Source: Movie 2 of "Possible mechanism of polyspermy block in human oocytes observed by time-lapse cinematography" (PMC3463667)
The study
The authors film donated human oocytes during in vitro fertilization, using a culture chamber built onto an inverted microscope, to study how fertilization by more than one sperm is prevented. About 1 h after insemination the cumulus cells are gently removed and imaging begins.

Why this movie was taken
It is one of three oocytes in which two sperm could be seen within the zona pellucida (ZP) in the same field. It comes from the same recording as Movie 1. Single panel, Nomarski differential interference contrast, no fluorescent marker and no drug treatment. The circles are drawn on by the authors: blue is labelled "leading sperm", red is labelled "following sperm". Frames were acquired every 10 s in this phase of imaging; the printed clock runs from 000:00:15:10 to 000:00:44:50, apparently min:s in the last two fields. No scale bar is visible in the first and last frames.

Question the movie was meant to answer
How does each of the two circled sperm move relative to the ZP and the oocyte over time, and is there any relation between the behaviour of the two?

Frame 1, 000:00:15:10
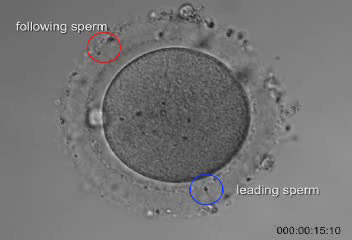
This is a human egg about an hour or more after insemination, with the sperm that have reached its coat competing to fertilize it. The granular oocyte sits inside the zona pellucida, a thick glycoprotein shell separated from the oolemma by a narrow perivitelline space. A small refractile body beside the oolemma is probably the first polar body, which would fit an egg arrested at metaphase II. Cumulus remnants and other sperm or debris cling to the outer zona.

To fertilize, a sperm must bore through the zona, cross the perivitelline space and fuse with the oolemma. In mammals generally, fusion triggers calcium oscillations that restart meiosis and release cortical granules; in mice, their protease ovastacin cleaves ZP2, blocking new sperm binding. The oolemma also becomes refractory. How quickly such changes affect a sperm already inside the human zona is less clear, and two sperm in one field let the authors test this.

At this moment neither sperm appears to have fused. The leading sperm's compact dark head lies deep, near the inner zona margin but still short of the oolemma. The following sperm, whose head is hard to tell from nearby particles, is in the outer zona on nearly the opposite side, so direct contact between the two is ruled out. One frame cannot show whether either is advancing.

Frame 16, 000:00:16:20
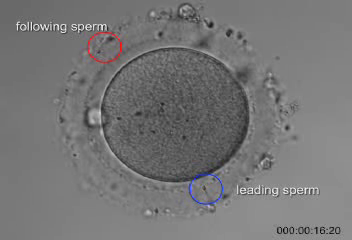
Over these 70 seconds neither sperm makes a clear advance toward the egg. Once the oocyte's drift is removed, the leading sperm's head gains at most about half a micrometre, taking the egg as roughly 115 µm wide. It is still well short of the oolemma, with no sign of fusion. A thin line trailing outward from the head is now easier to see and is probably its flagellum, which would put the head foremost and the tail back in the zona. That suits a sperm boring inward, with beating providing thrust and the head working through the glycoprotein matrix, but frames 10 s apart cannot resolve the beat.

The following sperm holds its depth in the outer zona, although its probable head, a small dark body, edges about half a micrometre along the coat. A faint line runs outward from it and may be its tail lying obliquely in the coat; focus could explain why it shows up.

Movement this small could be slow penetration or a temporary stall. With the leader not yet at the oolemma, the follower's lack of inward progress cannot be attributed to a block triggered by the leader's fusion.

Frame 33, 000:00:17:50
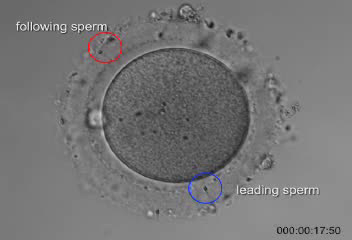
The following sperm is now probably creeping sideways within the zona, while the leading sperm makes little headway. Over these 90 seconds the follower's small dark head shifts about 1 µm along the coat beyond the drift shared by the egg and zona particles, with almost no gain in depth. The head is more distinct, and the faint line still runs outward from it. Tail-driven movement through an oblique track would do this, although a change in tilt could contribute.

The leading sperm's head gains no more than about 0.3 µm, too little to call penetration, and there is still no sign of fusion. The head looks darker and narrower by the end. Human sperm heads are flattened, so this could be the head tilting or rolling in its track, but a small focus change would look the same. Such slow boring probably reflects the resistance of the inner zona.

The oocyte's cytoplasm begins to look coarser in part of its periphery near the follower's side. With neither sperm at the oolemma, this cannot be read as a response to either of them, and early calcium signals would be invisible here.

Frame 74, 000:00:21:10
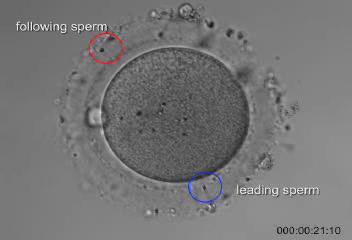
The following sperm keeps creeping obliquely through the zona, while the leading sperm still scarcely gains on the oocyte. Over these 200 seconds the follower's head moves about 1.6 µm along the coat and 0.4 µm inward relative to the zona around it, a steady drift of roughly half a micrometre per minute. Its head also becomes darker and rounder, through tilt or a change in focus. A steady shift in one direction fits tail-driven boring along a slanted track better than rocking in place.

The leading sperm's head gains only about 0.2 µm beyond the egg's drift, with the probable flagellum trailing outward. Its inner stretch of zona may resist it more strongly, and fusion has not visibly begun.

Inside the oocyte, a few dark inclusions creep in different directions, and the granules in the cortex near the follower's side become distinctly coarser than elsewhere, probably because the cytoplasm is being reorganized there. This cannot be a reply to a fused leader, which has not reached the oolemma. The two sperm therefore show no linked behaviour yet.

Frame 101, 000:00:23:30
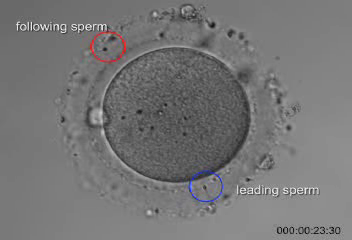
Both sperm now make slow progress through the zona. Over these 140 seconds the follower's head edges the same way as before, beyond the egg's drift and the zona particles around it, by about 1.6 µm along the coat and 0.7 µm inward if the oocyte is about 115 µm wide. Because the direction persists, slow oblique penetration is the likeliest explanation. Sperm often cut slanted tracks through mammalian zonae, which would make depth gain slow even with sustained thrust.

The leader's head also gains about 0.7 µm toward the oolemma relative to the nearby zona, which brings its creep since 15:10 to roughly 1.5 to 2 µm. It is therefore boring very slowly rather than fully stalled, and a wide gap remains, so fusion is still not visible after more than eight minutes. The follower's motion shows that its part of the zona still permits movement, as expected if no block has yet been triggered. The coarser cortical granules persist near the follower's side.

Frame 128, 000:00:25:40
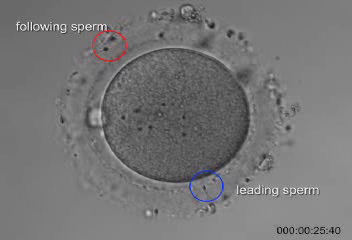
The following sperm continues its slow, slanted passage through the zona, while the leading sperm has stalled. Over these 130 seconds the follower's head edges the same way as before, although the egg and several zona particles drift slightly the other way. Its gain relative to them is about 1 µm, of which roughly 0.6 µm is inward. That persistence fits tail-driven boring better than passive drift, but a change of tilt could still account for some of the shift.

The leader's head and trailing line move only with the egg, so its earlier creep has ceased for now. It has not visibly fused. Inside the oocyte the coarsened cortical zone near the follower fades, and the coarser texture now lies nearer the polar body, so this pattern appears to travel around the egg. The follower's gain beside a stationary leader suggests that the two sperm are still acting independently, each limited by its own stretch of zona.

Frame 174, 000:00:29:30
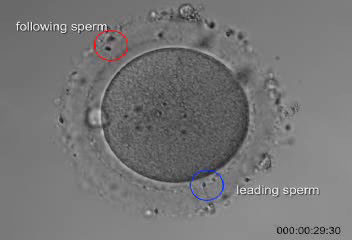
The leading sperm suddenly starts boring inward again after its stall. For most of these 230 seconds its head gains no more than about 0.4 µm, then in the last 10 seconds, between 29:20 and 29:30, it jumps about 1.5 to 2 µm toward the egg while the oolemma and nearby zona particles barely shift. The gap narrows visibly, and the probable flagellum still trails outward. The stall was therefore a pause and not permanent arrest, and a step this abrupt suggests that resistant matrix ahead of the head gave way. The head still has several micrometres to go, so fusion has not visibly begun.

The following sperm continues its slanted creep by roughly 2 µm, with about 1.2 µm of inward gain, so it is turning more directly toward the egg. Its head also looks more elongated, as a flattened head might when rolling or tilting in its track.

The follower advances throughout, so the leader's resumption does not stop it. This fits an egg that has not yet triggered a block. The oocyte's inclusions shift and blur, but this could be slow cytoplasmic movement through the focal plane and does not demonstrate activation.

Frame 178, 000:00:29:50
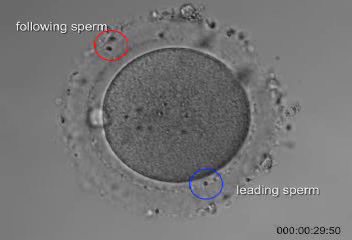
The leading sperm keeps boring inward through the last of the zona. Over 20 seconds its head gains roughly 1 µm toward the oolemma beyond the sideways drift it shares with the egg, while the particle beside it and the oolemma show no matching inward shift. That is about 3 µm per minute, many times faster than its early creep of under 0.2 µm per minute, although slower than the jump it made just before 29:30. The head also changes from narrow to rounder, which could mean that it is rolling or tilting in its track as the matrix yields, unless focus has shifted. A gap of several micrometres to the oolemma remains, so neither arrival nor fusion is visible.

The following sperm shows no separate movement that these frames can resolve. Twenty seconds is too short to call this an arrest, since its earlier creep would carry it only about 0.2 µm in this time. With the leader still unfused, there is no reason yet to link the two behaviours.

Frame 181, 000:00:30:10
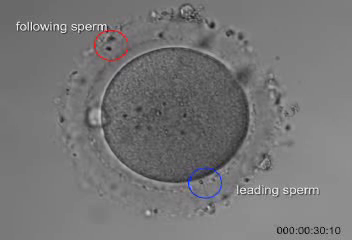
The leading sperm is probably breaking out of the inner zona into the perivitelline space. Its head shifts about 2 to 3 µm beyond the egg's drift in 20 seconds, mostly in the last 10, which is far faster than its earlier creep. This motion carries it sideways along the egg surface as well as inward, and the gap to the oolemma shrinks clearly.

A sudden sideways swing suits a head released from its narrow track while the tail, still gripped by the zona, keeps driving it; the faint trailing line now seems slightly offset from the head. The place fits too, because the head now lies level with the row of particles that marks the inner zona margin. A bend in the track could also explain the swing. The head looks smaller with a paler centre, so it may have rolled as well, though focus could contribute. A thin gap apparently remains, so fusion is not visible.

The following sperm's expected creep over this interval, about 0.2 µm, is too small to resolve, so neither progress nor a stop can be read from it.

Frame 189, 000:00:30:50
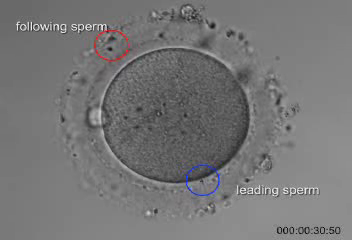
The leading sperm is probably crossing the last of the perivitelline space and may be making first contact with the oolemma. Its sideways swing has ended; over these 40 seconds the head gains about 1 µm toward the egg, mainly in the second half, after allowing for the egg's slight drift. The remaining gap is now too thin to resolve, so close apposition cannot be told from attachment. A faint line still runs outward from the head, which suggests that the tail remains largely in the zona and could be pressing the head inward. The head turns from pale-centred to small and dark, perhaps by rolling, though focus could do this too.

In mammals, sperm IZUMO1 binding to egg JUNO precedes fusion, but adhesion molecules and fusion are invisible here, and the cytoplasm shows no clear response. The following sperm is probably still creeping: its head gains roughly 0.4 µm inward, close to the limit of what can be followed but in line with its earlier pace.

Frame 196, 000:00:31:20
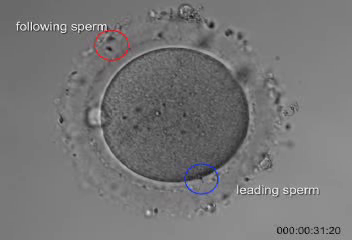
The leading sperm has probably reached the oolemma and attached to it. Its head gains roughly 1 to 1.5 µm inward beyond the egg's small drift, mainly between 31:00 and 31:10, and then stays merged with the dark rim of the egg, with no gap left to resolve. This makes contact more likely than it was at 30:50, although a head slightly above or below the egg's equator could overlap the rim without touching it. The probable tail still trails outward, so its thrust may be holding the head against the membrane.

Contact is not fusion. In mammals, binding and membrane merger follow attachment, and any calcium response would be invisible here. The cytoplasm shows no evident reaction.

The following sperm still appears to edge inward at its earlier pace, by a few tenths of a micrometre, and its head looks a little more oblique, perhaps from a small tilt. From here, any block that the leader triggers becomes possible, so the follower's next few minutes are the real test.

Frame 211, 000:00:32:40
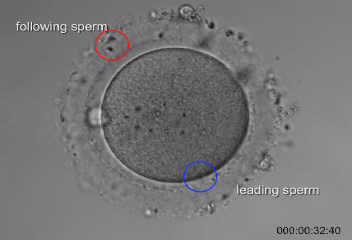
The leading sperm is probably held on the egg surface, and the following sperm's inward creep seems to end. The leader's head stays a distinct dark point on the oolemma until about 31:40, then loses contrast, and by 32:40 the rim there looks smooth. In mammals, the egg membrane merges around the middle of the sperm head and cortical actin helps draw the head in, which could remove its sharp edge against the rim. The trailing line fades too, and several inclusions in the oocyte sharpen meanwhile, so a tilt of the head or a small change in focal depth would look the same. Fusion may be starting but cannot be seen.

The following sperm has worked its way to about the middle of the zona's thickness. It gains its last few tenths of a micrometre by about 31:50 and then adds nothing up to 32:40. At its earlier pace it would have gained only about half a micrometre in those 50 seconds, so the stop is suggestive rather than proven. It comes less than a minute after the leader's apparent attachment, which is soon enough to raise the possibility of a link.

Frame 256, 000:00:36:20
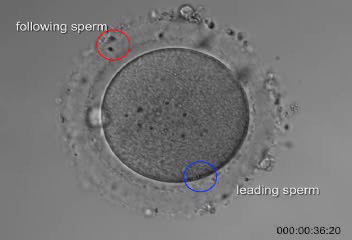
The following sperm has stalled, in the first interval long enough to test it after the leader's attachment. Over these 220 seconds its head stays at the same depth, about midway through the zona, within about 0.1 µm of the egg and nearby zona particles; its earlier creep would have carried it about 2 µm. The order fits a block triggered by the leader: zonae of fertilized human oocytes still bind sperm but are penetrated far less often (PMC1712232). In mice, however, the zona's penetration block builds over tens of minutes (PMC12894720), much slower than this stop. The leader itself also paused for about six minutes in the zona and then resumed, so a spontaneous stall remains possible.

The leading sperm appears held at the egg cortex. A small dark mark shows at the rim around 33:10 to 33:50, then fades to faint granularity by 36:20, so incorporation is at most gradual. The oocyte's inclusions creep in different directions by a micrometre or two. The zone of coarser cortical granules moves from the polar body's side toward the leader's side, and because it was already travelling before attachment, it does not report activation.

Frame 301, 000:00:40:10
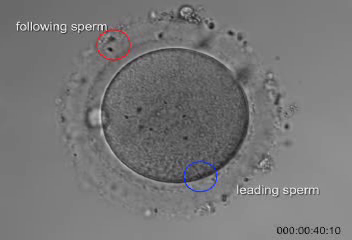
The following sperm remains stalled about midway through the zona. Over these 230 seconds its head stays within a few tenths of a micrometre of its place relative to the egg and coat, where its earlier creep would have carried it about 2 µm. The standstill now spans about eight minutes, following some sixteen minutes of nearly steady creep without any comparable pause, so a link to the leader is more plausible. A hardened zona or a loss of the follower's own motility would look alike, because tail beating cannot be resolved.

The leading sperm shows no distinct head at the oolemma, only faint granularity in the cortex, which fits gradual incorporation but does not prove it. The cytoplasm there becomes clearly coarser, but this is probably not a local reaction to the sperm: the coarse zone swept in from the polar body's side, continuing a circuit of the egg that began before the leader arrived. It therefore helps to mask any sperm head in the cortex. One inclusion creeps roughly 3 µm toward the leader's side while others barely move. No second polar body or pronucleus is visible, as expected this early.

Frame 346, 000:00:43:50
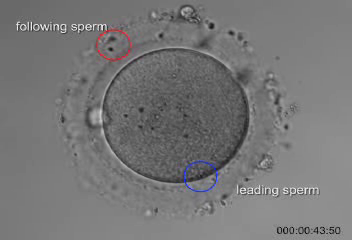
The following sperm remains arrested about midway through the zona. Over these 220 seconds its head shifts no further than a neighbouring zona particle does, so it gains no depth of its own. The standstill now lasts about twelve minutes, over which its earlier creep would have carried it roughly 7 µm. A block set off by the leader is the more attractive explanation, since this is about twice as long as the leader's own stall in the zona before it resumed. Even so, a single pair cannot separate a changed zona from a sperm that has lost its thrust.

The leading sperm shows no separate head, and the cortex where it attached keeps only faint dark granularity, which is consistent with continued incorporation. The coarse zone of cortical granules still lies on that side and spreads onward, away from the polar body, so the texture cannot be credited to the sperm. The perivitelline space does not measurably widen. Inclusions creep by up to about 2 µm in differing directions, and small ring-like ones come into view, probably by moving through the focal plane. No second polar body is visible, so activation remains unproven.

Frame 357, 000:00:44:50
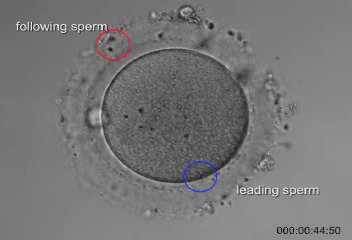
The following sperm ends the movie still arrested, about midway through the zona. Over this last minute its head moves only with the coat, by no more than neighbouring particles do, so the standstill now lasts about thirteen minutes. The leading sperm shows no separate head at the oolemma, and the cortex there keeps only faint granularity, so its incorporation remains an inference. Some inclusions fade while others barely move, probably by leaving the focal plane. No second polar body is visible.

Taken together, the leader crept, stalled, broke through in about two minutes and reached the egg while the follower crept steadily. The follower then stopped within about a minute of that contact. This order fits a signal spreading from the egg to the zona, perhaps through cortical granule release, which could halt a sperm already inside it. The stop is much faster than the zona's penetration block in mice, which builds over tens of minutes (PMC12894720). The movie shows neither granule release nor zona hardening, and a follower that simply lost its thrust would look the same.

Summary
To fertilize, a sperm bores through the zona, crosses the perivitelline space and fuses with the oolemma. At 15:10 the leading sperm lay in the inner zona, about 10 µm from the oolemma (taking the egg as 115 µm wide), and the following sperm lay in the outer half of the zona, nearly opposite. The leader crept about 1.5 to 2 µm by 23:30, stalled for about six minutes, then jumped inward at 29:20 to 29:30. It left the inner zona around 30:10 and apparently reached the oolemma by 31:10 to 31:20. Its head lost contrast by 32:40, briefly reappeared, then faded, so fusion and incorporation are probable but not directly seen. The follower travelled about 9 µm at a nearly steady 0.6 µm per minute, with about 5 µm of depth gained, to roughly the middle of the zona. It stopped at about 31:50 and held its place until 44:50. No second polar body or pronucleus appeared. In the longer recording of the same egg (Movie 1), what is probably a second polar body is visible by about 2 h 20 min and the egg has cleaved by 22 h 30 min, so it was fertilized, though that does not identify the sperm.

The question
The movie answers most of the descriptive part. The leader goes from inner zona to oolemma (15:10, 23:30, 29:30, 30:10, 31:20), while the follower creeps obliquely (15:10 to about 31:50) and then stops (32:40 against 44:50). The follower kept its pace while the leader was stalled, while it broke through, and up to its apparent attachment. It stopped within about a minute of that attachment; the estimate of the stop runs from 31:30 to 32:10, depending on which zona particles serve as reference. That order supports a relation, and the distance between the sperm excludes direct contact. It does not prove cause: fusion is not directly visible, the follower's tail beat is unresolved, and one pair cannot exclude coincidental loss of thrust. In another egg of the same study (Movie 4) the follower also stops gaining depth at about the time the leader reaches the egg, and the authors state that its tail was still beating, which favours a changed zona over a failing sperm.

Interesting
First, the follower stops on nearly the opposite side of the egg, halfway through the zona. If causal, the signal crossed the egg and much of the zona within about a minute. Zonae of fertilized human oocytes are penetrated less often although they still bind sperm (PMC1712232), but in mice the penetration block has a time constant near 48 minutes (PMC12894720), so this would be unusually fast. Confidence in the stop is high, in the cause moderate. Calcium imaging with a cortical granule exocytosis marker, and faster filming of the tail, would test it.

Second, the leader stalls for about six minutes, jumps 1.5 to 2 µm in 10 seconds, then swings sideways at the inner margin. This could be sudden release from a resistant inner layer. Confidence in the jump is high, in the explanation moderate, because tilt and focus interfere. Z-stacks, with measurements of zona stiffness by depth, would test it.

Third, a zone of coarser cortical granules travels around the egg: near the follower at about 20 min, beside the polar body by 26 to 33 min, and at the leader's side at 36 to 44 min. Movie 1 shows the same circuit repeating about every 38 minutes, at about the same speed before and after attachment. The coarse cytoplasm around the attachment site is therefore probably a passing wave and not a response to the sperm. Confidence in the pattern is fairly high, in its cause low; imaging organelles, actin and calcium in fertilized and uninseminated eggs would test it.

